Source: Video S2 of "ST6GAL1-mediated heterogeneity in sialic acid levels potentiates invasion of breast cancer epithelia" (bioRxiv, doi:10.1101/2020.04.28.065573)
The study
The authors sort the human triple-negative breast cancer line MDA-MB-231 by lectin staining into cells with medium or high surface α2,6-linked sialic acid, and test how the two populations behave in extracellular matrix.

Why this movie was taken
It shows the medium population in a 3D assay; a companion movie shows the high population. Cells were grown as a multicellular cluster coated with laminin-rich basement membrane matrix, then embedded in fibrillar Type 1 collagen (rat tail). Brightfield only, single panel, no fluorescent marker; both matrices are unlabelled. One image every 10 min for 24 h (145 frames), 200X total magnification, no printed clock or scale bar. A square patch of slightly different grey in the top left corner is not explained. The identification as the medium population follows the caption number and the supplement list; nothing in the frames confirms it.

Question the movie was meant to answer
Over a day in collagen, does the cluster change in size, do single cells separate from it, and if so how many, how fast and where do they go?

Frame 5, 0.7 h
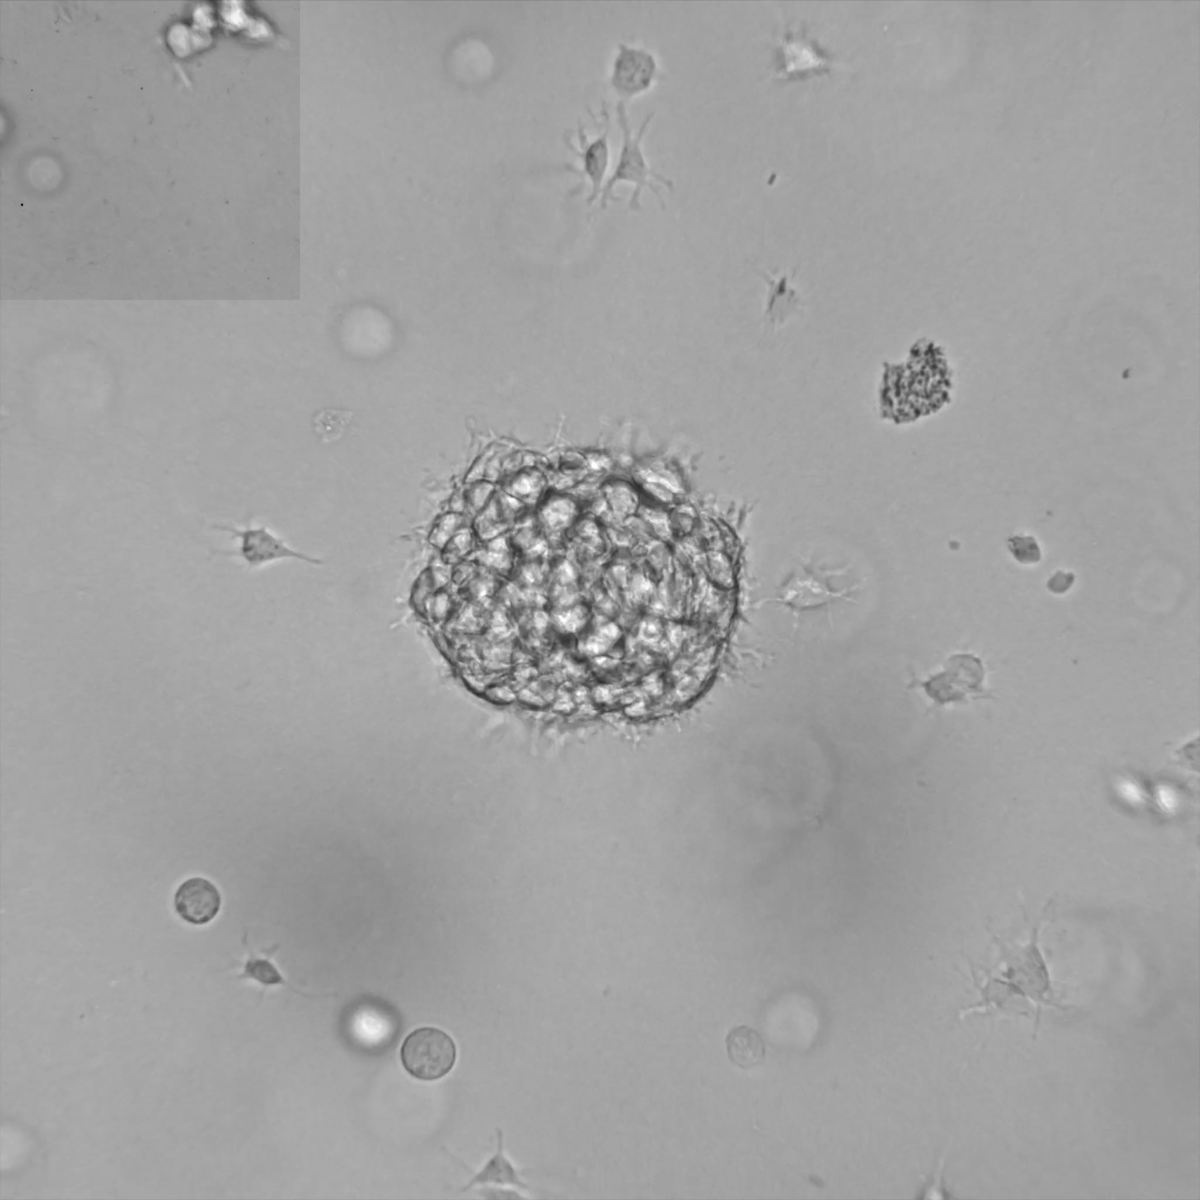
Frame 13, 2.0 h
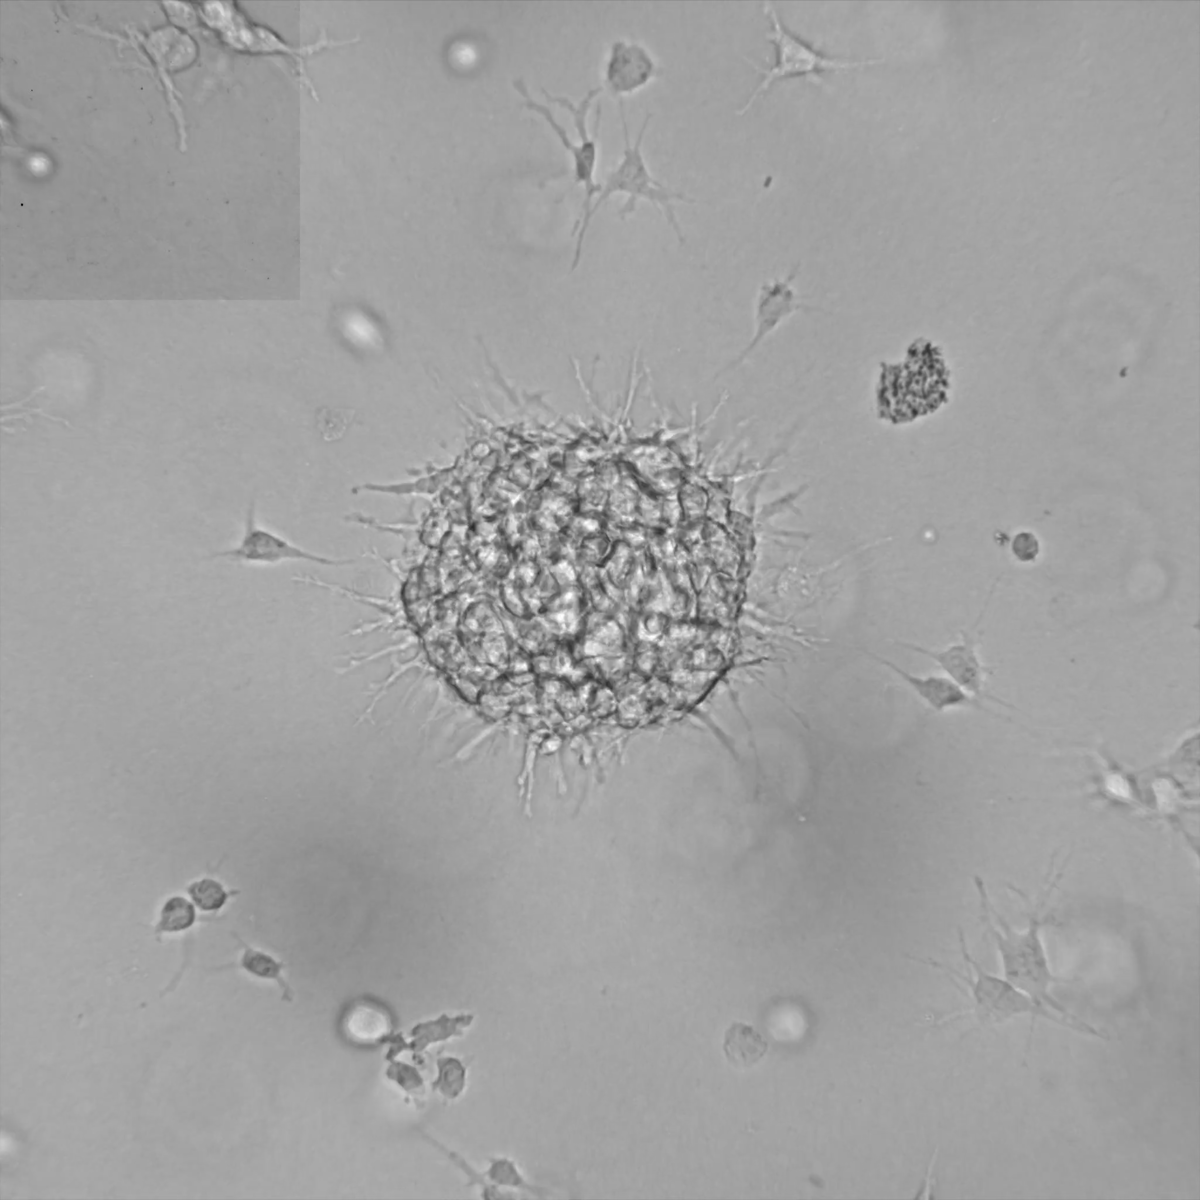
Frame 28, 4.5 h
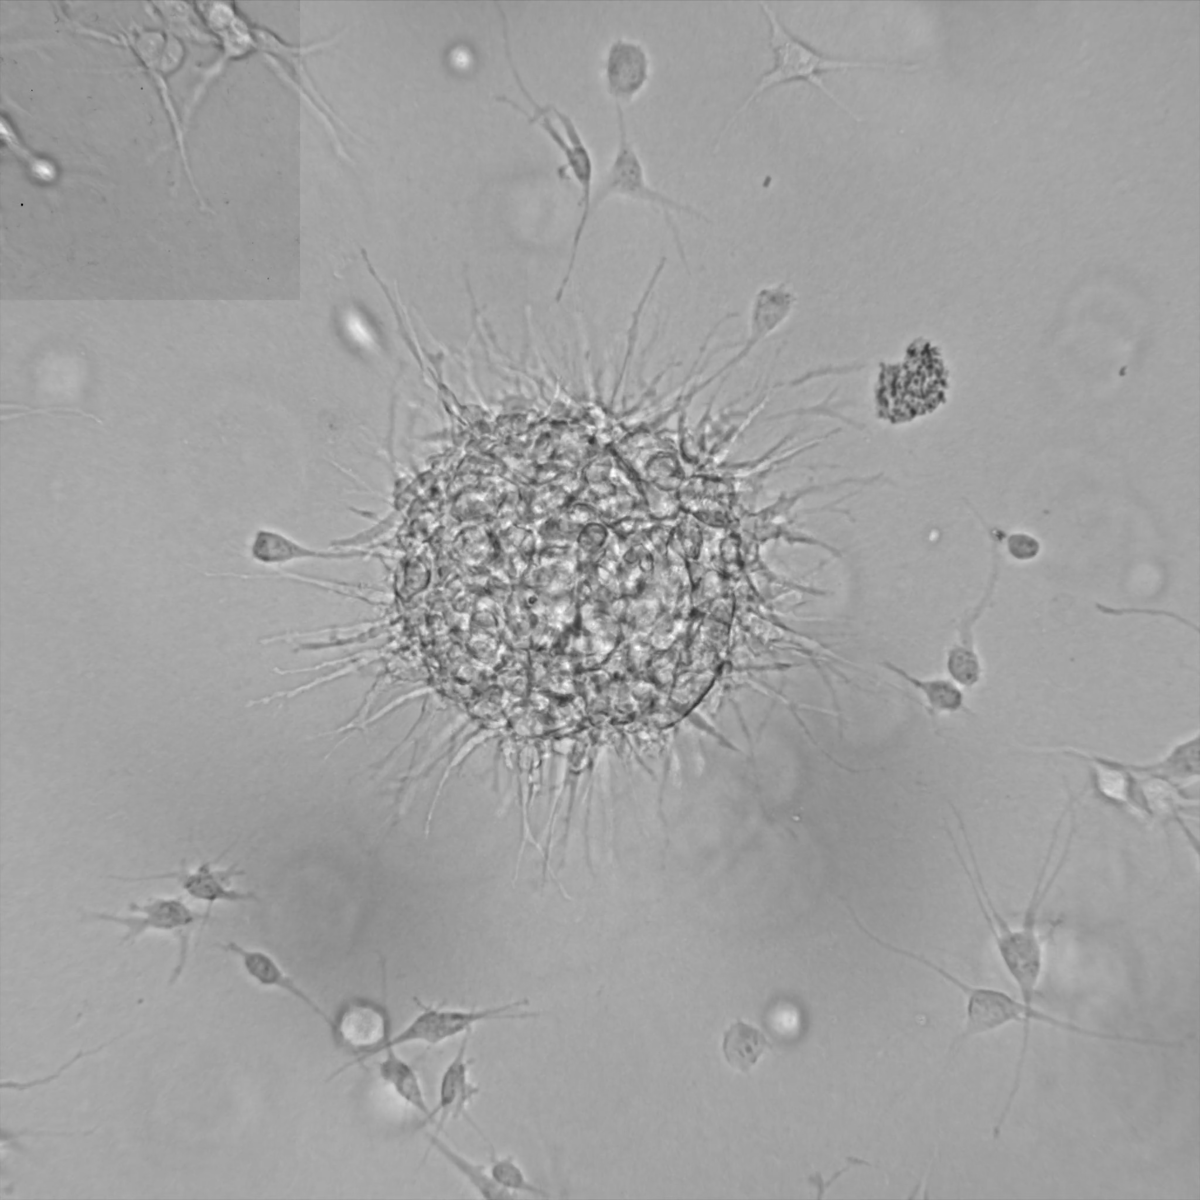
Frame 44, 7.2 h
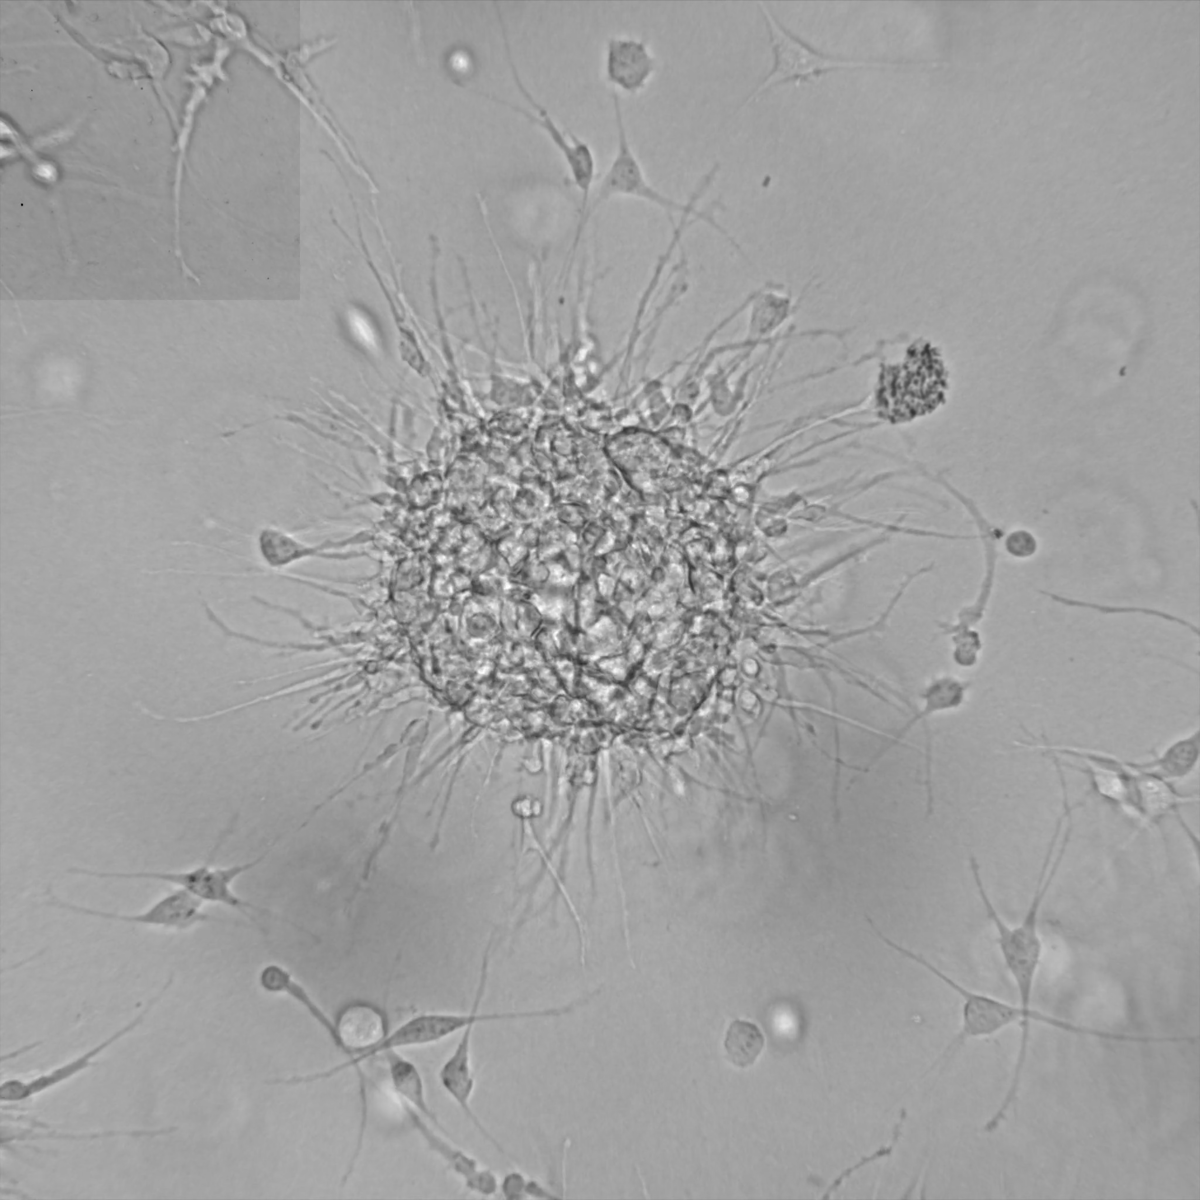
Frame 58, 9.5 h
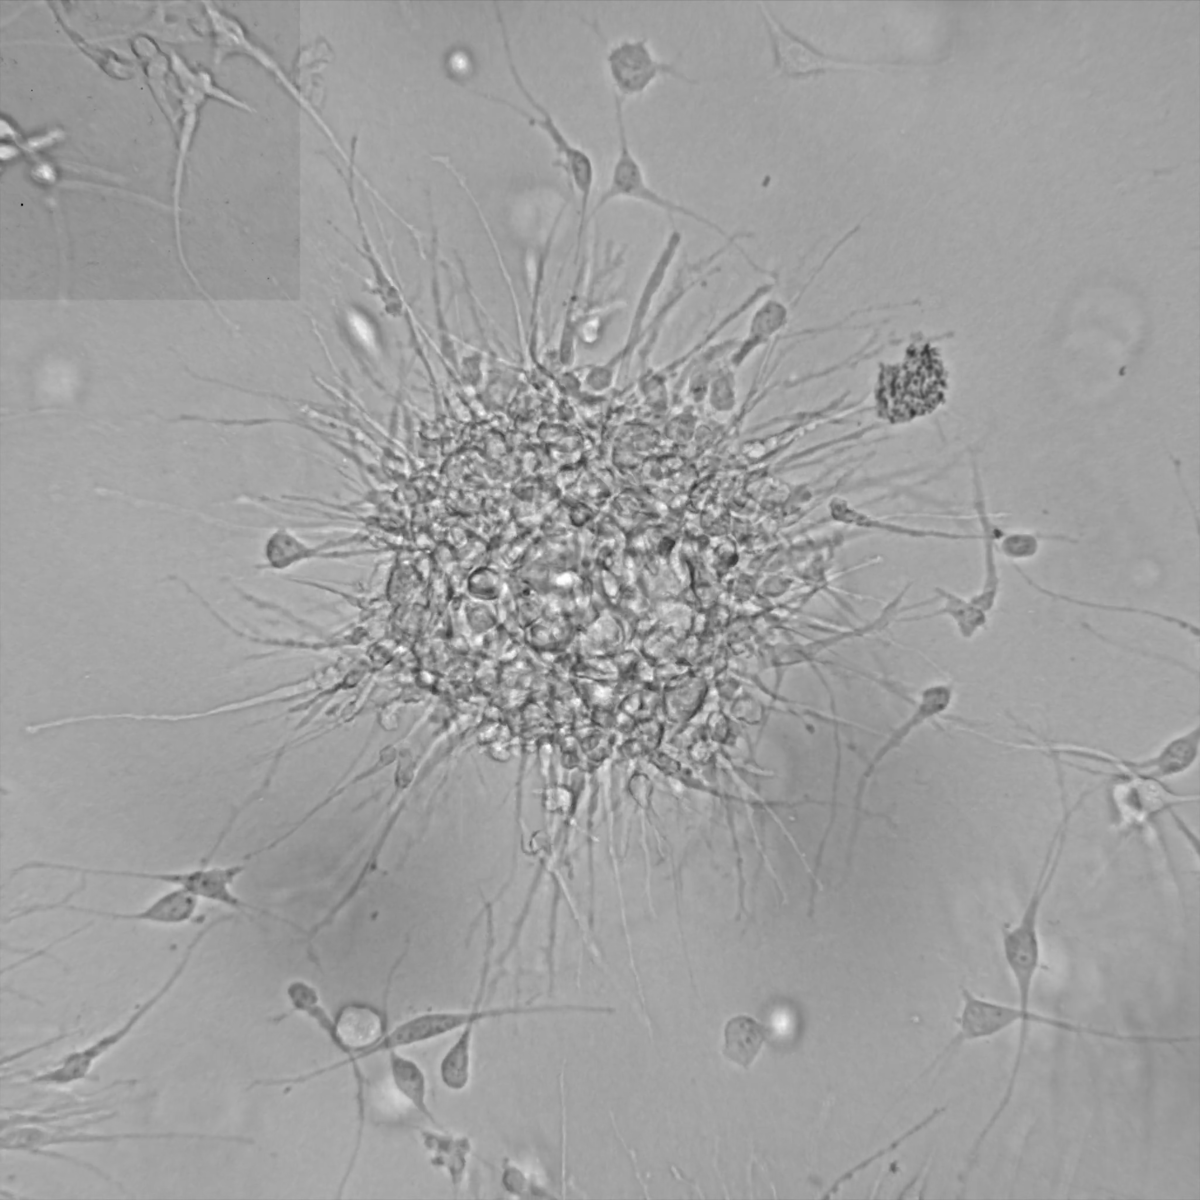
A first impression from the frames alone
Lone cells also wait for hours, so coat and neighbours may not explain the delay before bodies move. Frames: lone cells send out processes by 0.7 h, like cluster surface cells, yet most bodies barely move for the first 8-9 h. The first clear lone-cell shifts come at about 8-11 h, close to the time when margin bodies start out (5.3-9.5 h). Inference: lone cells have little cell-cell adhesion to break and perhaps no continuous laminin coat, so a shared cause is plausible. Candidates are slow pore widening by proteases, collagen remodelling, or recovery after embedding. This makes the lone cells an unplanned internal control and weakens coat crossing as the rate-limiting step.

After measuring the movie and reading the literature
Most lone cells had not moved by 12 hours
Tumour cells lying outside the cluster mostly put out processes early, but only 3 of 19 had moved one cell width by 12 hours and about 6 of 19 by 24 hours, so they are a poor match for the cells leaving the cluster.

Untested first: no movie here varies the coat, proteases or gel age, so the cause of the delay stays open, and rim onset was timed by eye for only three bodies.

The first reader saw that cells lying alone in the collagen send out processes within 0.7 h but keep their bodies still for 8-9 h, about when rim cells start to leave the cluster. A shared cause was proposed, weakening the laminin-rich coat as the slow step.

I stabilised the movie on a debris clump and tracked 19 non-cluster bodies from 2 h, after the early jump had settled. The early processes are real for most spread cells. So is the slow start: no body shifts half a diameter before 7 h, and seven of 19 do so at 7.2-10.7 h, which favours the first reader. But only three of 19 moved a full diameter by 12 h (8.5, 10.7, 11.2 h) and six by 24 h, the late ones at 15.5-20.8 h. The 24 h count is approximate because some late identities are uncertain. About one of eight bodies that touched no neighbour moved; five of six movers came from pairs or newly divided daughters.

At the rim, two bodies passed one diameter at about 7-8 h, a third only after about 11 h. About 14-16 bodies stood one diameter beyond the 4.5 h edge by 11.8 h, on a circumference of about 34 cell widths (an eye count with a rough denominator). Edge position and frame change rise smoothly.

In S3, none of four lone bodies moved a diameter by 12 h, although rim cells were out by 9.5 h. In S1, one of seven did; rim onset there was not measured. S4 has no usable lone cells.

The lone cells are a poor control for the coat. Clusters were kept 48 h in 4% basement-membrane medium and no separate uncoated cells are described, so strays were probably exposed too (inference). The same group reports that uncoated clusters rapidly fell apart into single cells. A related assay shows long processes before the body crosses the membrane.

The paper prints crops of these movies and plots number and velocity of single cells, not onset.

What remains is modest: lone cells here were not faster than rim cells, so neighbours need not be the brake. Why rim cells seem to do better is not settled by brightfield.

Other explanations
1. Shared gel-wide or recovery clock (about 20%). For: 7 of 19 half-diameter shifts at 7.2-10.7 h, none before 7 h; two rim bodies at about 7-8 h. Against: no population step; 13 of 19 lone bodies not released by 24 h; S3 lone cells 0 of 4 by 12 h.
2. Coat crossing limits rim cells, lone cells slow for another reason (about 15%). For: the same laboratory reports that uncoated clusters rapidly break into single cells (PMC6700745); long processes precede the nucleus across basement membrane (PMC10605924). Against: the coat cannot be seen; lone cells may be coated.
3. Drift, focus or tracking artefact as the cause of the immobility (about 5%). Against: jump over by frame 13, speck within 4 px, crops confirm most identities to 12 h. For: some late identities are uncertain.
4. Lone cells mostly damaged or arrested (about 5%). Against: many have long live processes and several divide.
Confounder: L1's smooth 25 px move toward the cluster could be inward gel traction, as beads show elsewhere (PMC13639091).

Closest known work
Nearest: PMC6700745 (opened by keyword), same laboratory, line and assay. Same: solitary cells with slender front and lagging nucleus. Differs: it reports that uncoated clusters in collagen rapidly disintegrate into single cells, so a coat control already exists and suggests the coat matters. Left as new: only the count of non-cluster cells that stay still, which the passages read do not give.
PMC10605924 (opened by keyword): MDA-MB-231BO spheroids with basement membrane in collagen. Same: long processes at about 8 h, before bodies cross. Differs: ties them to membrane crossing and says individually migrating cells lack them; here some non-cluster cells carry long ones.
PMC13639091 (opened by keyword): single-cell and spheroid migration respond differently to vimentin; spheroids pull collagen inward. No lag comparison in passages read.
PMC7892880 (abstract only): endometrial stromal spheroids, but not single cells, moved directionally in collagen, over days.
PMC5458548 (abstract only): migration rises with cell density through IL-6/IL-8; not tested here.

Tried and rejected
Automatic backward tracking of ten rim bodies: rejected, templates locked onto static background; replaced by visual tracking of three and a polar eye count. S1 tracks 8 and 9 discarded (clump; empty patch); S1 track 3 failed after about frame 65 and was followed by eye. Common onset in whole-frame change: none seen, though that signal is dominated by the cluster and processes and may miss lone bodies. S4: no lone cells in focus at the start. Seven literature searches: no returned title or opening described a lone-versus-rim delay. A first draft said nine of 19 bodies moved 20 px or less; the table in a check gives ten.

